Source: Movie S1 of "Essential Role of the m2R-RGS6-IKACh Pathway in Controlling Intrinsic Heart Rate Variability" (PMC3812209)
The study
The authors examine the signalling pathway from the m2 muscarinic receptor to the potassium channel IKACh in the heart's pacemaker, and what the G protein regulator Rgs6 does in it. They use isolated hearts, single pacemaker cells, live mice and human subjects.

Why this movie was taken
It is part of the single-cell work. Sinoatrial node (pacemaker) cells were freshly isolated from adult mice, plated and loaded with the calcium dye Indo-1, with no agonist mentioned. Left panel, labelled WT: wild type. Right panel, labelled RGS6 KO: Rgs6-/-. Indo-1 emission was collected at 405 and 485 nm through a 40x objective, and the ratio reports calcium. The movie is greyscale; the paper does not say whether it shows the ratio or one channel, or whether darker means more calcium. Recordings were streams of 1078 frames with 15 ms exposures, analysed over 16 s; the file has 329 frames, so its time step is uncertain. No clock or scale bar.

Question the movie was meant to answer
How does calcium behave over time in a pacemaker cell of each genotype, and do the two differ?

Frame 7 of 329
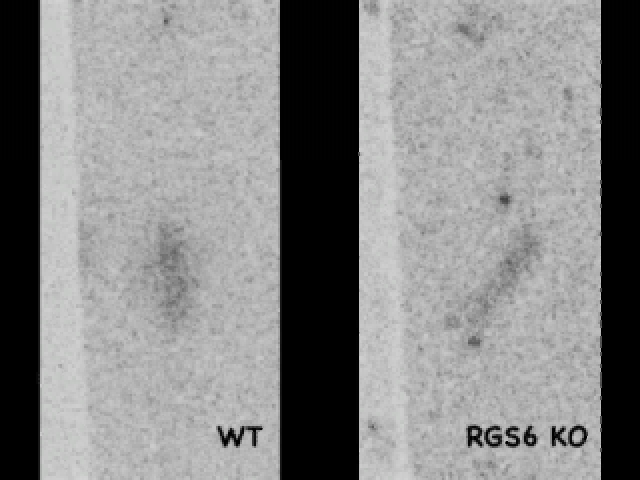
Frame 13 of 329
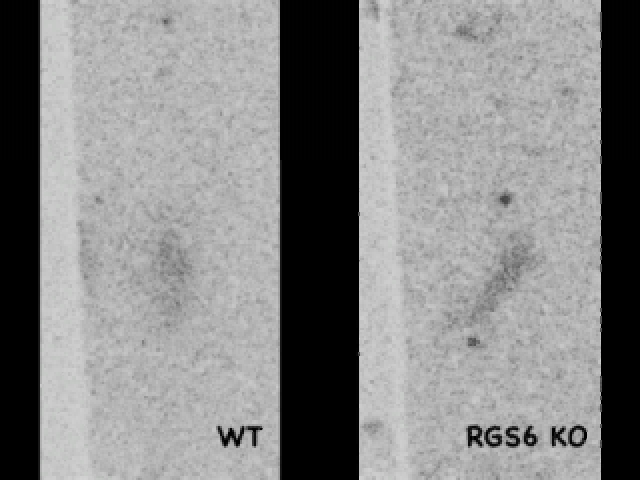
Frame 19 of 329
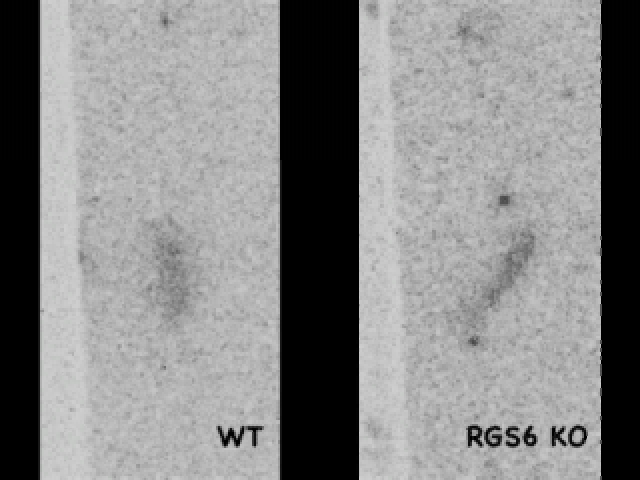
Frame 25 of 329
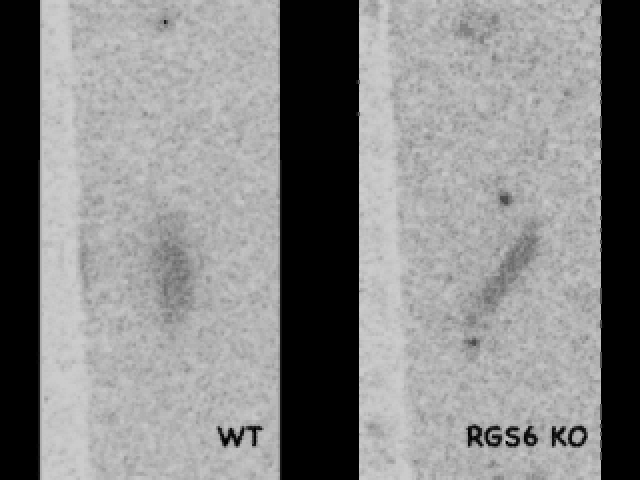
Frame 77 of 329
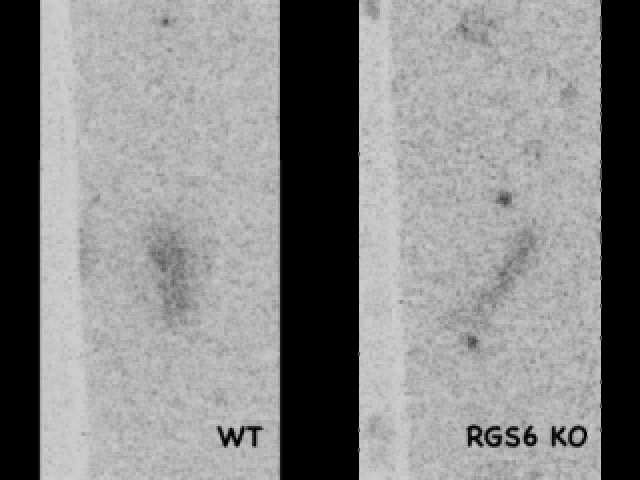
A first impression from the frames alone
Three pauses account for about three quarters of the knockout's slowing. Seen: knockout onsets are near frames 6, 34, 76, 103, 129, 183, 211, 238, 269 and 315. Six short intervals total about 167 frames and three long ones (42, 54, 46) about 142. Nine wild-type cycles of 24.3 frames would take about 219, so the excess is about 90 frames. The pauses supply about 69 of these and the short cycles about 21. Most of the rate deficit is therefore intermittent, and the ordinary cycle is only about 15% longer. Inference: a constant extra IKACh from unrestrained Gβγ predicts similar lengthening of every cycle. Intermittent failure suggests either bursts of channel activity or a cell close to a threshold between firing and rest. A mean rate would hide this, and the two parts could have different causes.

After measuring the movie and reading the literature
Uneven slowing in a mutant heart pacemaker cell
In one filmed mouse pacemaker cell lacking Rgs6, three long gaps between beats account for about 77% of the time lost compared with the one normal cell beside it, but the paper's only other mutant trace shows no such distinct gaps, and skipped beats near the firing limit are already known.

What would prove the cause is missing: no voltage, no channel blocker and only one movie. The claim kept is therefore about one cell. Distinct pauses occur in 1 of 2 published Rgs6-/- cells, 3 of 9 intervals in the movie and 0 of 28 in Fig 3D.

In the pixels the first reader's count is right. The knockout fires ten times; six intervals last 26 to 31 frames and three last 42, 54 and 46, while the wild-type cell stays between 22 and 27. Of 91 lost frames, pauses supply 70, or 77%. No frames are repeated or spliced. A beat a third of normal size would nearly always have been found in the pauses; a tenth-sized one would not.

The fraction is fragile. Resampling gives 0 to 93%, and long and short intervals are not significantly separate groups. Other wild-type yardsticks give 71 to 91%. The knockout transient is also broader, so some of the slower basic cycle may reflect kinetics or temperature. This cell's beat-to-beat variation is more than twice the group average.

Fig 3D, which I read by eye, cuts both ways. Its three arrowed intervals carry only 28% of the loss, but they are 3 of 28. Compared fairly, the slowest third carries 64%, against 77% in the movie. Simple stretching of a wild-type rhythm predicts 43-51% and 37-44%, so even lengthening is rejected in both cells. Yet a shift in the median explains about 87% of the slowing in Fig 3D and only 39% in the movie. Uneven lengthening repeats; dominance by pauses does not.

The reader's inference is half right. Nearness to threshold fits, and is the paper's own view: the cells are hyperpolarised and Rgs6 'sets the excitability threshold'. But a constant extra potassium current need not lengthen every cycle alike: in a mouse cell model a steady repolarising current produces skipped beats (PMC3923067). Bursts of channel activity or two causes are not required. Against my reading, a simple noisy integrator rarely gave so large a share.

The paper already says delayed firing lowered the rate, and its whole-heart tachogram shows upward spikes from a floor. Non-firing episodes with normal firing between them are known in HCN4 mutant cells (PMC7641277). What is left as new is a number from one unusually irregular cell.

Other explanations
1. Cell-to-cell variation, a damaged cell or a striking example chosen for display: about 25%. For: one cell per genotype, RMSSD more than twice the group mean, no distinct pauses in Fig 3D. Against: group differences in skipped beats, frequency and RMSSD, n=11-20.
2. Bursts of IKACh or switching between firing and non-firing modes: about 12%. For: carbachol gives episodic non-firing in mouse SAN cells (PMC7641277). Against: those episodes last many seconds; here single intervals; no current recorded.
3. Missed beats of an unperturbed clock: about 2%. Long/short ratios 1.53, 1.67, 1.95 are not whole multiples.
4. Splice, repeats, display: about 1%, excluded by frame tests.
Separate from these: a frame-period or temperature difference between panels could make the 15% short-cycle part (transients about 20% wider) but not the pauses. Not excluded.

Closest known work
Nearest: PMC3812209 (source, opened): same cells and movie, delayed firing said to lower the rate, threshold idea stated. Left as new: only the numerical split in one cell.
PMC3923067 (opened, passages): mouse SAN model; repolarising bias current gives skipped beats. Model, no Rgs6.
PMC7641277 (opened, passages): HCN4FEA mouse SAN cells fire at normal rate between non-firing episodes of about 29 s; carbachol gives episodic firing. Different gene, much longer pauses.
PMC13174630 (opened, passages): rabbit SAN cells, carbachol gives sparse irregular firing or dormancy. Agonist present.
PMC9730041 (opened, passages): adenosine raises mean cycle and variability, partly via IKACh. No pause fraction seen.
PMC5830425 (opened, passages): HCN4 knockdown, sinus pauses, stronger vagal response.
PMC3695077 (not opened, title and opening only): local calcium releases and cycle variability.

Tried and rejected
Repeated or spliced frames: none. Hidden beats in pauses: none above about 30%. Diastolic drift in pauses: flat. Whole-number multiples: no. Two-group separation: not significant. Uniform lengthening: rejected in both KO cells. White-noise integrator as sufficient cause: poor fit. Larger beat after a longer interval: r=0.67, p=0.047 in the movie; r=0.55 in Fig 3D by eye, ordinary recovery. My first draft set 28% (3 of 28) against 77% (3 of 9), an unequal comparison; replaced by matched thirds. Nine searches showed no pause/basic-cycle split in Rgs6-/- cells.

